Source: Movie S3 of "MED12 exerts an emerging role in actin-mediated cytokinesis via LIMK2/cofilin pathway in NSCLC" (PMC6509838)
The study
The authors use CRISPR-Cas9 to knock out MED12, a subunit of the Mediator transcription complex, in human non-small cell lung cancer cell lines. They compare growth, cell division and the actin cytoskeleton in cells with and without MED12.

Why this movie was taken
It is the control film, showing cells with normal MED12 (MED12-WT); a separate movie shows knockout cells. The cells are PC9 human lung adenocarcinoma cells in culture, expressing LifeAct-TagGFP2 (green), which labels filamentous actin (F-actin). There is a single panel showing green fluorescence only, with no label for nuclei or microtubules. Live imaging was at 37 °C with a 40x dry lens on a Yokogawa CV1000. The methods give one image every 5 min for live imaging; that this interval applies to every frame of this 450-frame file is not confirmed. No clock or scale bar is visible in the frames seen.

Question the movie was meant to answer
How is F-actin arranged in these control cells, and how do its distribution and the cells' shape change over time, including during any division?

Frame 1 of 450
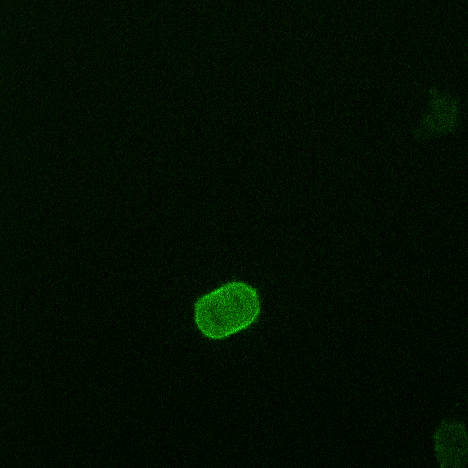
The central PC9 cell has a smooth, rounded outline with its F-actin gathered in a continuous cortical shell, most likely because it is already in mitosis, probably in anaphase. It is elongated by about a third, its two long sides are straight rather than bulging, and LifeAct along both of those sides is about 20-25% brighter than over the ends, as expected if an equatorial actomyosin band is starting to form. Two faint dim regions lie toward opposite ends, where separating chromosome masses could be excluding the probe. Without a DNA label this stays an inference; an ingressing furrow in the next frames would settle it.

LifeAct-TagGFP2 binds actin filaments but also diffuses freely, so the interior haze is probably largely unbound probe, while the rim reports the cortex. In dividing animal cells generally, RhoA drives formin-built actin and myosin II to stiffen this cortex, then concentrates contraction at the equator to cleave the cell; the daughters later re-adhere and spread using Arp2/3-driven protrusions and stress fibres. Here the equatorial enrichment is modest, and no protrusions or stress fibres are visible. Two neighbours are much dimmer, from lower expression or a different focal height, so they say little about actin.

These cells keep MED12, a Mediator subunit that regulates transcription, so the film sets the baseline for actin remodelling and division against which the knockout is compared.

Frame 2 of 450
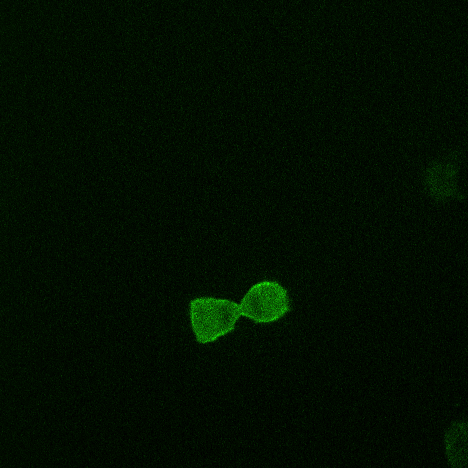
The cell has cleaved into two daughters, joined only by a narrow neck across the old long axis, which confirms that it was in mitosis and supports the anaphase reading. Furrowing went from undetectable to nearly complete between two frames. That fits a 5 min interval, since ring closure in cultured human cells typically takes roughly 5-10 min, but a longer gap is possible.

An actomyosin ring probably drove the constriction. LifeAct is not clearly brighter at the neck than in the surrounding cortex, perhaps because ring filaments disassemble as they close. Whether the daughters still share cytoplasm, or a midbody has formed, cannot be told without a microtubule label.

The daughters already differ: one stays round, while its sister has corners and a flat outer edge, probably from adhesions anchoring it as it begins to respread. Each has a dim region facing the neck, perhaps a re-forming nucleus.

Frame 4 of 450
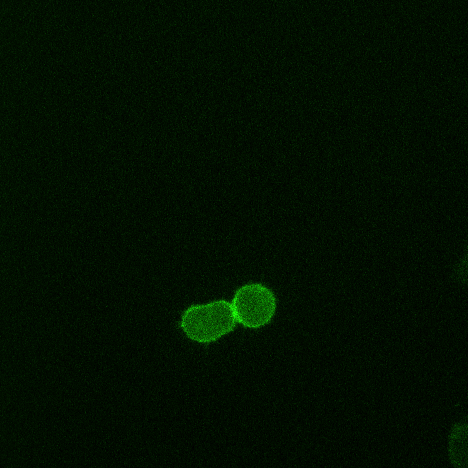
The daughters are drawing together and rounding up, so the narrow neck gives way to a broader contact between their cortices. F-actin is now brightest at that contact. Two apposed cortices would add their signal, but new actin polymerised at a cadherin-based junction, as other epithelial cells build, or actin left around the closed ring could contribute. Whether abscission has occurred stays unknown.

One daughter passed through an oval shape and is now nearly spherical, as expected if cortical tension is even. Its sister lost its corners, pinched into two lobes and then smoothed to a shallow waist, probably through uneven myosin contraction or release of residual attachments. That argues against my earlier reading that it had begun to respread; its corners more likely marked old anchors.

The dim areas facing the neck have faded, perhaps as chromatin decondenses and the small probe enters new nuclei, although a focal shift could do the same. Neither daughter shows stress fibres or a broad lamellipodium yet.

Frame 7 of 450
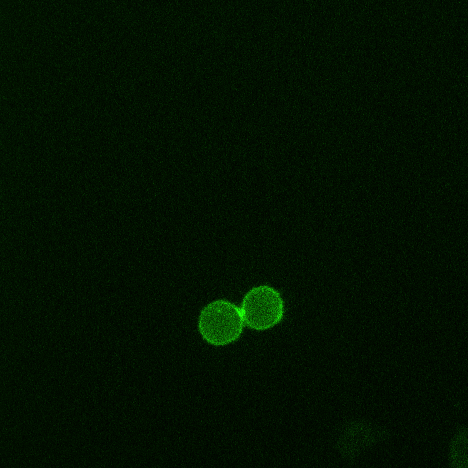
Both daughters are now near-spherical, with continuous F-actin cortices, because cortical tension still outweighs spreading and cell-cell adhesion. The formerly two-lobed daughter lost its waist within one frame, then barely changed shape; an even contractile cortex around pressurised cytoplasm would do this once uneven tension or anchorage is relieved. The sisters are similar in size, consistent with a symmetric cleavage.

F-actin along their contact has condensed from a band into a compact focus, now near one edge and about twice as bright as the free rim. Two overlapping cortices alone could give that much. The contact keeps the width it reached after the neck gave way and has grown no further. A persistent focus favours ring-derived actin around an intercellular bridge, although a small nascent junction could look alike, and abscission remains unresolved.

Neither daughter has respread in this focal plane. A dim neighbour with a ragged outline, if a single cell, shifted over two cell diameters in each of two successive intervals; at 5 min that is too fast for typical epithelial crawling, so it was probably drifting, loosely attached.

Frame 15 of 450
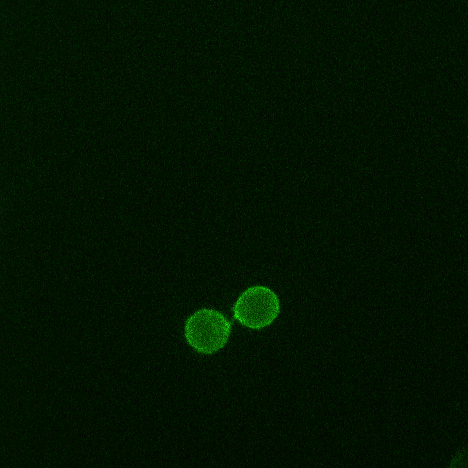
The daughters have lost their broad contact and are pulling apart, although a thin bridge probably still links them. They stayed pressed together for most of this interval, then opened a gap of about a quarter of a cell diameter within the last three frames (about 15 min at 5 min per frame). Facing tips on their cortices, with faint LifeAct signal between, suggest a membrane tether or intercellular bridge under tension. F-actin there is sparse, as known for late bridges, which lose actin before abscission; retraction fibres could look similar, so scission remains unproven.

The bright contact focus waxed and waned, then disappeared on separation, so I overstated its persistence: overlapping cortices probably contributed. Easy parting also argues against a strong cadherin junction.

One daughter moved farther than its sister, perhaps pulled by weak adhesions below this plane or drifting. Both keep round, continuous cortices without stress fibres or broad protrusions, so separation has preceded visible respreading.

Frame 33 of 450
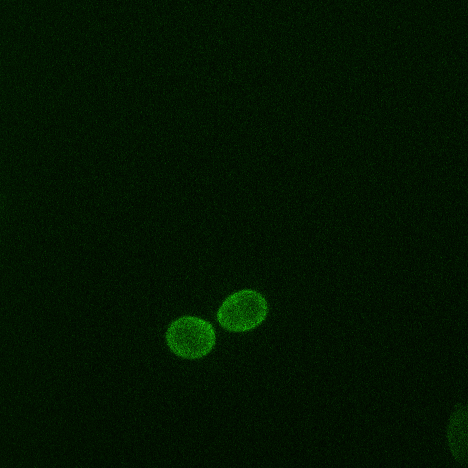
The daughters stay paired and are gradually relaxing from spheres into smooth ovals, an early easing of mitotic rounding rather than true respreading. The cortical F-actin rim is continuous but stands out less from the interior, as expected if RhoA-driven contractility falls after mitotic exit; bleaching or a focal shift could also soften it. Outlines are only slightly larger. Around frames 26-28 one daughter briefly carries a short, hazy LifeAct-positive bulge on its free side, probably a small protrusion or bleb. It is gone by frame 33, and about 2.5 h after cleavage at 5 min per frame there are still no stress fibres or lasting lamellipodia.

Separation did not progress: the gap narrowed, reopened with faint facing tips, then narrowed again, so "pulling apart" in my last note was too strong. The pair also shifted together by about a third of a cell diameter. A flexible tether or weak adhesion would explain both, though shared drift could too. The tips have now smoothed away and no bridge is visible, which is compatible with abscission but does not show it.

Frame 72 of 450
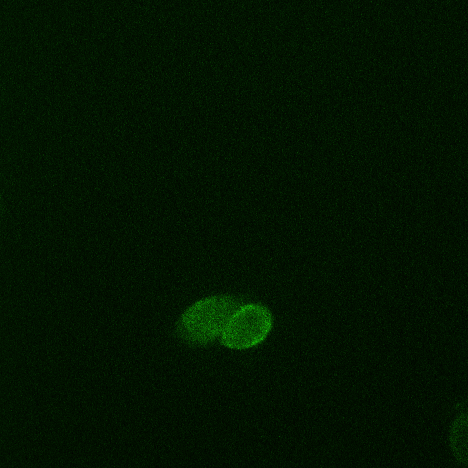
The daughters have come back together and now behave differently: one is probably starting to flatten, while its sister stays rounded. The first moved most, closing the gap, and after a brief reopening the pair stayed close before overlapping in projection by the end. Early on it made a short, pointed tip beside its sister, then lost its crisp cortical rim, lengthened and gained a hazy fringe. A cell settling onto the substrate would look like this if the focal plane grazed its upper surface, but a simple change in height would also blur it.

The sister keeps a sharp F-actin shell, so its cortex has not been dismantled; focus probably contributed to the softer rim I linked to falling RhoA activity. Its dimmer interior may include the nucleus.

No distinct junctional actin belt marks the contact, so overlap need not mean adhesion. Nearly 6 h after cleavage, if frames are 5 min apart, neither daughter shows resolvable stress fibres or a clear lamellipodium in this plane.

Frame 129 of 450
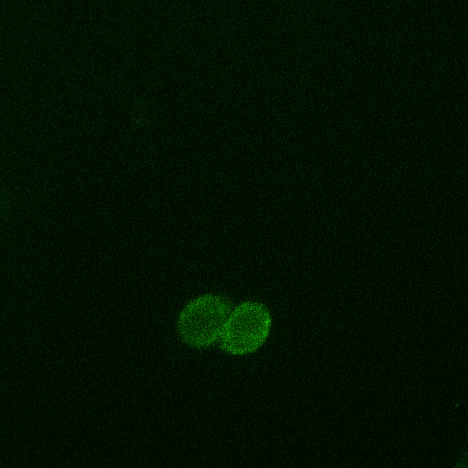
The daughters now persist as a rounded doublet in sustained contact. The one I suggested was flattening has instead become compact and round again, with a faint cortical rim. That reading is now doubtful: a tilt or height change probably produced its hazy fringe, though brief, failed spreading is possible.

Its sister rocked around the contact and swung back about twice. The facing cortices later met along a straighter interface, but F-actin there is no brighter than two apposed cortices could explain. Staying together through this reshuffling suggests weak, movable adhesion, probably cadherin-based, although a residual tether or confinement could also hold them. The pair as a whole barely travelled, so it may be anchored below this plane.

Both cells look slightly larger in cross-section than when newly divided, as expected of interphase growth. About 10-11 h after cleavage, if frames are 5 min apart, the rim stands out much less from the interior than it did just after division, so strong mitosis-like cortical contraction is no longer evident. No stress fibres or lamellipodia are resolved here, but this plane lies above the base, so basal spreading could be missed.

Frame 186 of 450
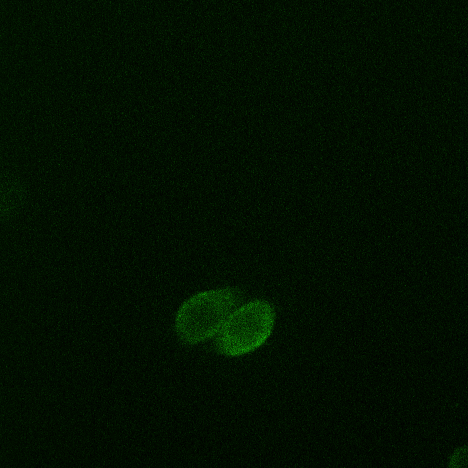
The daughters have enlarged their contact and flattened against each other, suggesting stronger cell-cell adhesion while they still show no resolvable spreading on the substrate. For roughly half the interval they stayed round and pivoted slowly around a short contact. Then, within about ten frames (50 min at 5 min each), they slid past each other, turned as a pair and became ovals lying side by side along a longer interface. They have largely kept this arrangement since, with a partial swing back.

LifeAct is now stronger on parts of the free outer cortices than along the contact. In other cell doublets, cadherin adhesion locally lowers actomyosin tension, letting the contact widen; that probably applies here, though tilt could make the interface look longer. The hazy ends might be small protrusions or cortex outside focus.

A neighbour entering at the field edge is also rounded with an F-actin rim, so this form is not unique to the pair and may reflect general poor attachment or a high focal plane.

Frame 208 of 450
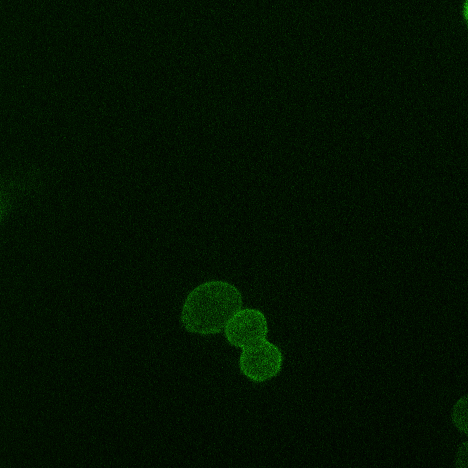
One daughter has now entered mitosis and divided, so it completed a full cell cycle while beside its sister. Its LifeAct rim sharpened from about frame 196 and its oval body became a sphere between frames 200 and 201, as expected when RhoA-driven actomyosin stiffens the cortex and substrate adhesions are reduced. It stayed round through frame 206, lengthened slightly at 207, probably in anaphase, then cleaved by frame 208, about 35 min after rounding at 5 min per frame. The two similar cells meet at a narrow neck, each with roughly half the sphere's estimated volume. The sphere itself held about twice the volume of a newborn daughter, so the cell had doubled in size over the cycle. The dim interior, probably nuclear, also evened out on rounding, consistent with nuclear envelope breakdown. The two cleavages are about 17 h apart, plausible for cycling cancer cells.

The contrast with true mitotic rounding suggests that the oval interphase cell was partly attached below this plane.

Its undivided sister has rounded and sharpened its rim by frame 208, but retains a flatter edge; it may be entering mitosis or have shifted in height.

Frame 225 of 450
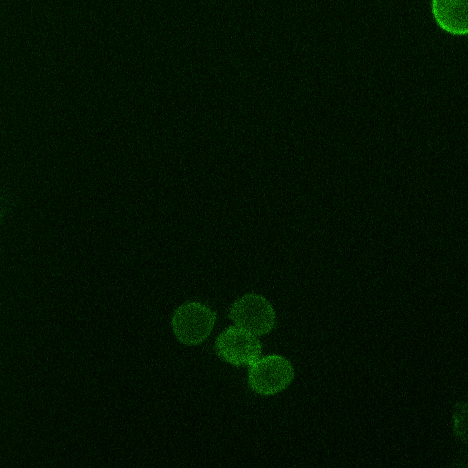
The sister has now divided too, turning the original doublet into four granddaughters and settling that its earlier rounding was mitotic rather than a height change. It was a smooth sphere by frame 209 and held that shape through 215. Its furrow is caught at 216, where both sides of the pinching equator carry about 20-25% more LifeAct than the cortex near the ends, fitting an actomyosin ring, and it had cleaved by 217. The two sisters' cleavages therefore fall about 40-50 min apart at 5 min per frame. After roughly 17 h, such close timing suggests they inherited similar size and cell-cycle regulator levels, as known for sister cells elsewhere.

The new daughters first look angular, as in the film's first division, then round up by 219, probably as residual anchors release or uneven cortical tension relaxes. Their LifeAct contact focus soon gives way to a gap with facing tips, suggesting a stretched bridge, though abscission is unproven. The earlier-divided pair, by contrast, keeps an F-actin-rich link, which stretched around 213-214; ring remnants or a small junction could explain it.

One new daughter now touches its cousin without a distinct actin belt, so adhesion there is uncertain.

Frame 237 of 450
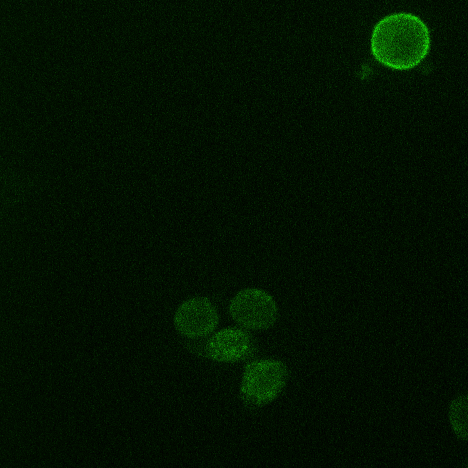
The four granddaughters are moving out of post-mitotic rounding, with the earlier-divided pair ahead, about 2.5 h after cleavage at 5 min per frame. Their F-actin-rich link lasted to about frame 230, then faded over the next two or three frames to a gap. This argues against a stable junction and fits late loss of ring or bridge actin, though it doesn't prove abscission. Both cells then lost their crisp rims, showed speckled LifeAct and became less round. One has an angular outline with a tapered end; the other has faint extensions at its base. Early respreading below this plane is likely, but a focal shift could also soften the rims. The later-divided pair stays rounder, although its rims have faded too.

A larger neighbour travelled inward as a tapered oval, then became a sphere with a strong, even F-actin cortex within one frame, between 235 and 236. It is about as large as the two mothers were when they rounded, so it is probably rounding for mitosis; detachment remains possible. Faint LifeAct patches beside it may be retracting protrusions or adhesive remnants.

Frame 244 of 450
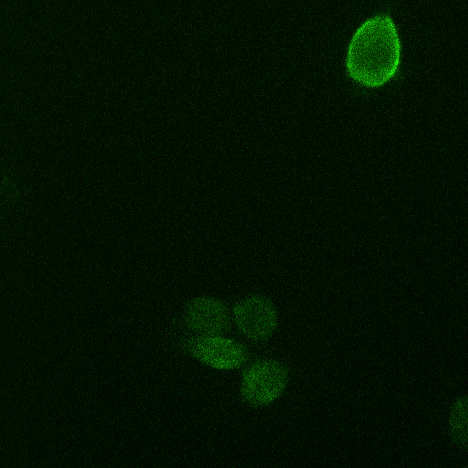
The large neighbour is probably a motile interphase cell, because it left the spherical state by the next frame and elongated without cleaving, so my mitotic-rounding reading now looks wrong. Its body moved about half a cell diameter toward the faint LifeAct patches by frame 241, then largely stopped. The patches disappeared as it approached, so they were more likely parts of a leading protrusion below this plane than retracting remnants. It then became angular and finally egg-shaped, with a tapered end facing away from its earlier travel and faint signal beyond it. Its strong cortex persisted, so a bright F-actin rim alone does not mark mitosis here. Local adhesion and uneven contraction probably shape it.

Among the granddaughters, one earlier-divided cell lengthened into a tapered oval with hazy signal at its outer end, supporting early respreading. Its sister lost its angular outline and rounded again, so spreading there is less convincing. The later-divided pair narrowed its gap, and one cell's edge blurred, perhaps through flattening or a height change.

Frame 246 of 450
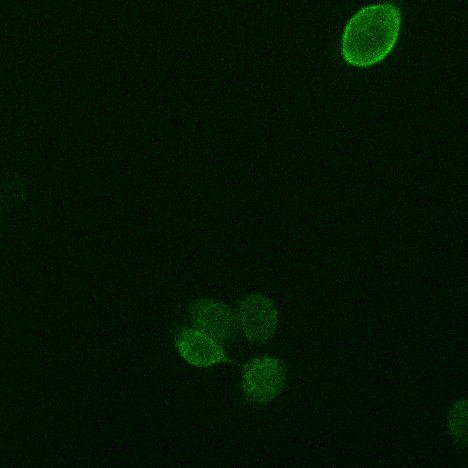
One granddaughter from the earlier division is now crawling away from its sister, about 3 h after cleavage at 5 min per frame. Its body shifts about 0.4 of a cell diameter into the area where the hazy outer signal lay, shortens, and leaves a tapered tail pointing back at the sister. The haze was therefore probably a protrusion below this plane, so the lengthening I read as early respreading was more likely the start of a migration step: actin-driven extension and adhesion at the front, then myosin-driven retraction behind. The tail continues as a thin LifeAct-positive thread that appears to cross the gap to the sister, which barely moves. Linking the two sisters so directly, it may be a residual intercellular bridge drawn out by the crawling cell; a retraction fibre left on the substrate could look the same.

The large neighbour has reversed its travel, now moving toward its formerly tapered end, where faint LifeAct again preceded the body. It keeps a strong F-actin cortex without a furrow, which supports motile interphase behaviour. The later-divided pair has closed its gap in projection, without an actin-rich junction.

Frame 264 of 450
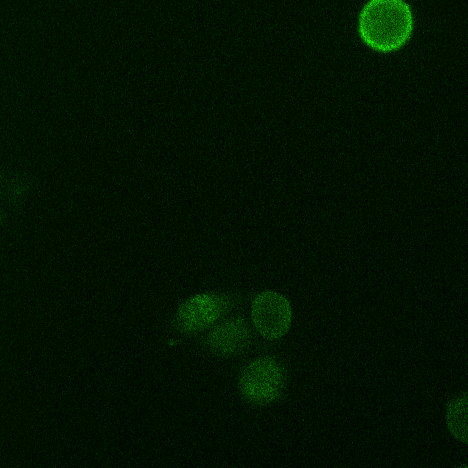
The crawling granddaughter stays joined to its sister by a thin LifeAct-positive thread until frame 250, about 3.5 h after cleavage at 5 min per frame. The thread lengthens to roughly two-thirds of a cell diameter as the cells part, and is lost by 251, after which the sisters move no farther apart for several frames. A late intercellular bridge stretched by migration and then cut or broken would explain this; daughter cells are known to pull on the bridge as they respread and move, and bridges lose their F-actin before abscission (PMC9730121). A retraction fibre ending at the sister remains possible.

The migrating cell then turns and passes around its cousin, while that cousin shifts into the middle of the group. Its new long axis and hazy leading end suggest repolarised actin protrusion below this plane, and a brief LifeAct-positive spot behind it at frame 264 may be a membrane remnant left at an adhesion. The later-divided pair reopens a gap without a lasting F-actin belt, so their contact looks weak and reversible.

The large neighbour makes one more short back-and-forth excursion, then rounds by frame 258 and stays spherical, with an even F-actin cortex. Its earlier sphere lasted only two frames, so sustained rounding makes mitotic entry more plausible now, but no furrow is visible and a pause with detachment remains possible.

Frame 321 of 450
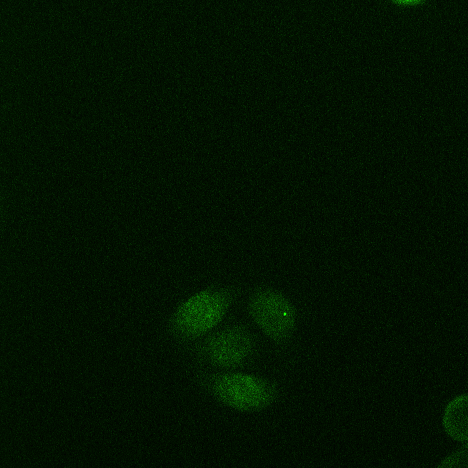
The four granddaughters have settled into a loose cluster, changing shape and orientation in place instead of dispersing, over nearly 5 h at 5 min per frame. The earlier migrating cell has paused beside its cousin, keeping hazy LifeAct at its tapered ends, so adhesive protrusions probably persist below this plane. The cousin at the centre moves slightly away from it, and a dim gap opens without a junctional F-actin belt, consistent with weak contact. The granddaughter on the centre cell's other side keeps its orientation until frame 302, then turns broadside by 311 and slides about half a cell diameter by 321, which suggests repolarised protrusion and traction. The small spot behind the migrating cell is gone by 266, too brief to interpret.

The large neighbour slides out of view over this interval. As long as its outline can be followed it remains a sphere of constant size with a strong cortex, for about 4 h (to about frame 306) after it rounded. The two mothers here spent only about 35-40 min round before cleaving, so ordinary mitosis no longer fits; weak attachment, or a prolonged mitotic arrest, would. Division out of view cannot be excluded. The sharp spot in one granddaughter appears in one frame only, so I don't read it as an actin structure.

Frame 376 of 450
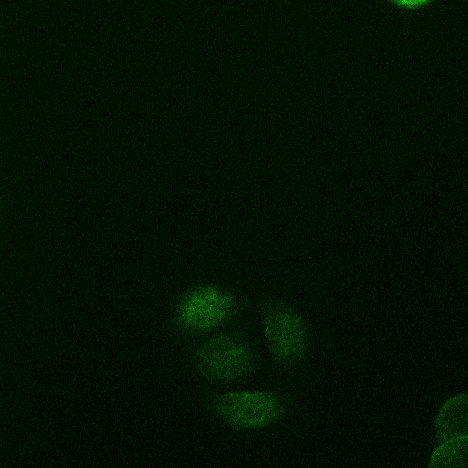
The four granddaughters are drifting slowly apart while remaining in interphase; none rounds up or furrows in this interval. The cell farthest from the once-migrating one, which had earlier turned broadside and slid, and the later-divided cell at the cluster's side each move about a third to half a cell length over roughly 4.5 h (at 5 min per frame). The central cell follows partway and looks slightly broader and dimmer. Slow crawling with weak cell-cell adhesion would explain this. The once-migrating cell barely travels and becomes rounder, losing its tapered ends.

All four lack a crisp F-actin rim, with LifeAct forming a diffuse core that fades outward. The core is probably thick cytoplasm and nucleus holding unbound probe, surrounded by thinner, partly spread cytoplasm below this plane. The gaps may therefore separate cell bodies only, so my earlier use of a gap as evidence of weak contact was too firm.

At one field edge, two neighbours keep rounded F-actin shells and stay in contact as one moves inward, and the large neighbour's bright rim comes partly back into view, so cells here still differ in rounding or height. The granddaughters are about 13-14 h past cleavage, short of the previous 17 h cycle.

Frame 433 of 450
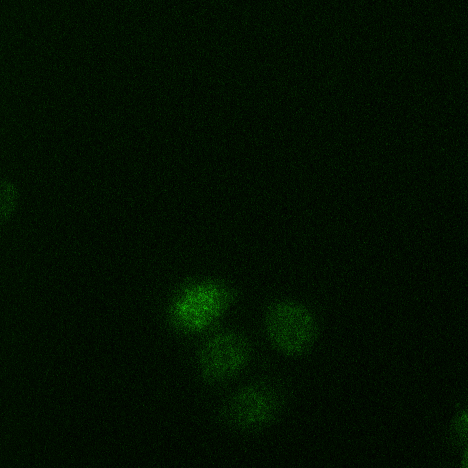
The granddaughters have stopped drifting apart and hold their places in the loose cluster for almost 5 h (at 5 min per frame). The cell at the cluster's side changes shape most: its oval body becomes a broader, nearly round one with a clearer edge by frame 414 and stays that way through 433. It probably drew in its margins and became taller in this focal plane. Mitotic entry is possible, but it lacks the crisp cortical F-actin shell of the earlier dividing cells, and about 95 min of roundness without a furrow exceeds their 35-40 min of mitotic rounding.

The cell farthest from the once-migrating one does the reverse, shrinking to a dim, diffuse core, as expected if it flattened below this plane. The once-migrating cell instead brightens in its core by roughly a fifth and is now clearly the brightest of the four. Because the two change in opposite directions, one shift of focus cannot explain both; they probably changed height individually, although probe level could also have changed.

All four are now roughly 18-19 h past cleavage, at or slightly beyond the previous cycle length, yet none visibly divides. Cycle length commonly varies between related cells, so this need not mean arrest.

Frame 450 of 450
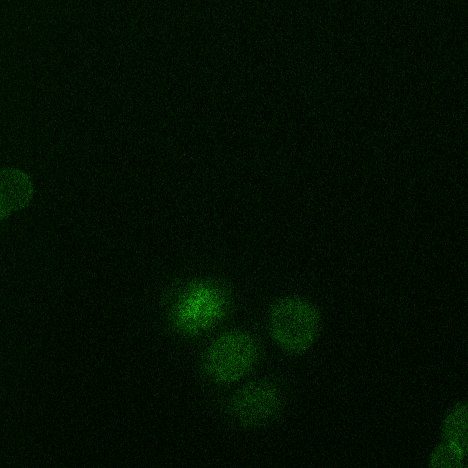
The granddaughters stay in interphase to the end of the film, about 19-20 h after cleavage at 5 min per frame, so this cycle has outlasted the roughly 17-18 h of their mothers without visible division. All four hold their positions. The side cell has now been nearly round for about 3 h with no lasting crisp F-actin shell or furrow, which makes mitotic entry unlikely. Its edge dims and recovers within a few frames, and the central cell's edge sharpens and softens repeatedly; such flicker probably reflects focus, so my reading that the side cell had grown taller is weakly supported.

At one field edge, two rounded neighbours move further into view, still touching, with LifeAct brightest at part of their contact. A small actin-rich junction or two overlapping cortices would explain it. At the opposite edge, a neighbour is joined by a second rounded body around frames 443-447, with a similar bright patch where they meet, so a second cell probably touches it.

In these MED12-WT cells, F-actin forms a sharp cortical shell during mitotic rounding, then becomes diffuse in this plane as daughters settle.

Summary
PC9 cells with normal MED12 cycle between a contractile mitotic state, with a sharp F-actin cortex, and a softer, weakly polarised interphase state. All times assume 5 min per frame. The founder cell, probably in anaphase at frame 1, had cleaved by frame 2. Its daughters separated, drew back together and spent about 16 h as an oval, mobile doublet with reversible contact. One daughter was round by frame 201 and cleaved by 208; its sister was round by 209, furrowed at 216 and had cleaved by 217, about 17-18 h after the first division. Each was round for about 35-40 min, at roughly twice a newborn daughter's volume. RhoA-driven actomyosin, known to round and cleave animal cells, probably drove these changes, but neither was labelled. The four granddaughters lost their crisp rims over the next few hours. One crawled off from about frame 245, joined to its sister by a thin thread until 250, then all stayed in a loose cluster. None had divided again by frame 450, about 19-20 h after cleavage. Spreading below this plane is likely but was not resolved.

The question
The movie answers this partly. Division is clear: F-actin forms a continuous cortical shell around the rounded cell, and each mother cleaves into two similar daughters (frames 1-2, 201-208, 209-217). A modest equatorial enrichment, about 20-25% over the rest of the cortex, is seen just before or during furrowing (frames 1 and 216); any stronger ring fell between frames. F-actin often lingers at the daughters' contact, at about twice the rim's brightness, then fades as they part (frames 4-15, 208-233). In interphase the cells become oval or irregular and LifeAct turns diffuse (frames 33, 264, 450), but focus and unbound probe contribute. Stress fibres, adhesions and basal protrusions cannot be judged in this plane. Abscission is unproven, and one lineage cannot set population rates.

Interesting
1. The sisters cleaved only about 40-50 min apart after roughly 17 h, yet all four granddaughters outlasted that cycle. Sisters may inherit similar cycle regulators, while light dose or crowding could slow later cycles. The relative timing is fairly certain, the cause is not. Many lineages with a FUCCI reporter, imaged at several light doses, would test this.

2. Sister cells stayed linked for different times. The actin-rich contact lasted about 1 h after the first division, under half an hour in the later-divided granddaughters, and nearly 2 h in the earlier-divided ones (to about frame 230). That last pair also showed a thin thread between them until frame 250, about 3.5 h after cleavage, lost as one cell crawled away. Bridge actin clearance, and so abscission timing, may vary. Confidence is moderate for the thread and low for its identity, because overlapping cortices, a small junction or a retraction fibre look similar. Midbody, ESCRT-III and E-cadherin markers would separate these.

3. A large neighbour moved back and forth with a strong cortex, then stayed round for about 4 h without visible division (about frames 258-306). It is no larger than the mitotic mothers, so its size gives no reason to call it polyploid; it could be weakly adherent and highly contractile, or arrested in mitosis. Moderately sure of the movement and roundness, unsure of the cause; a DNA label, z-stacks and ROCK inhibition would test it.

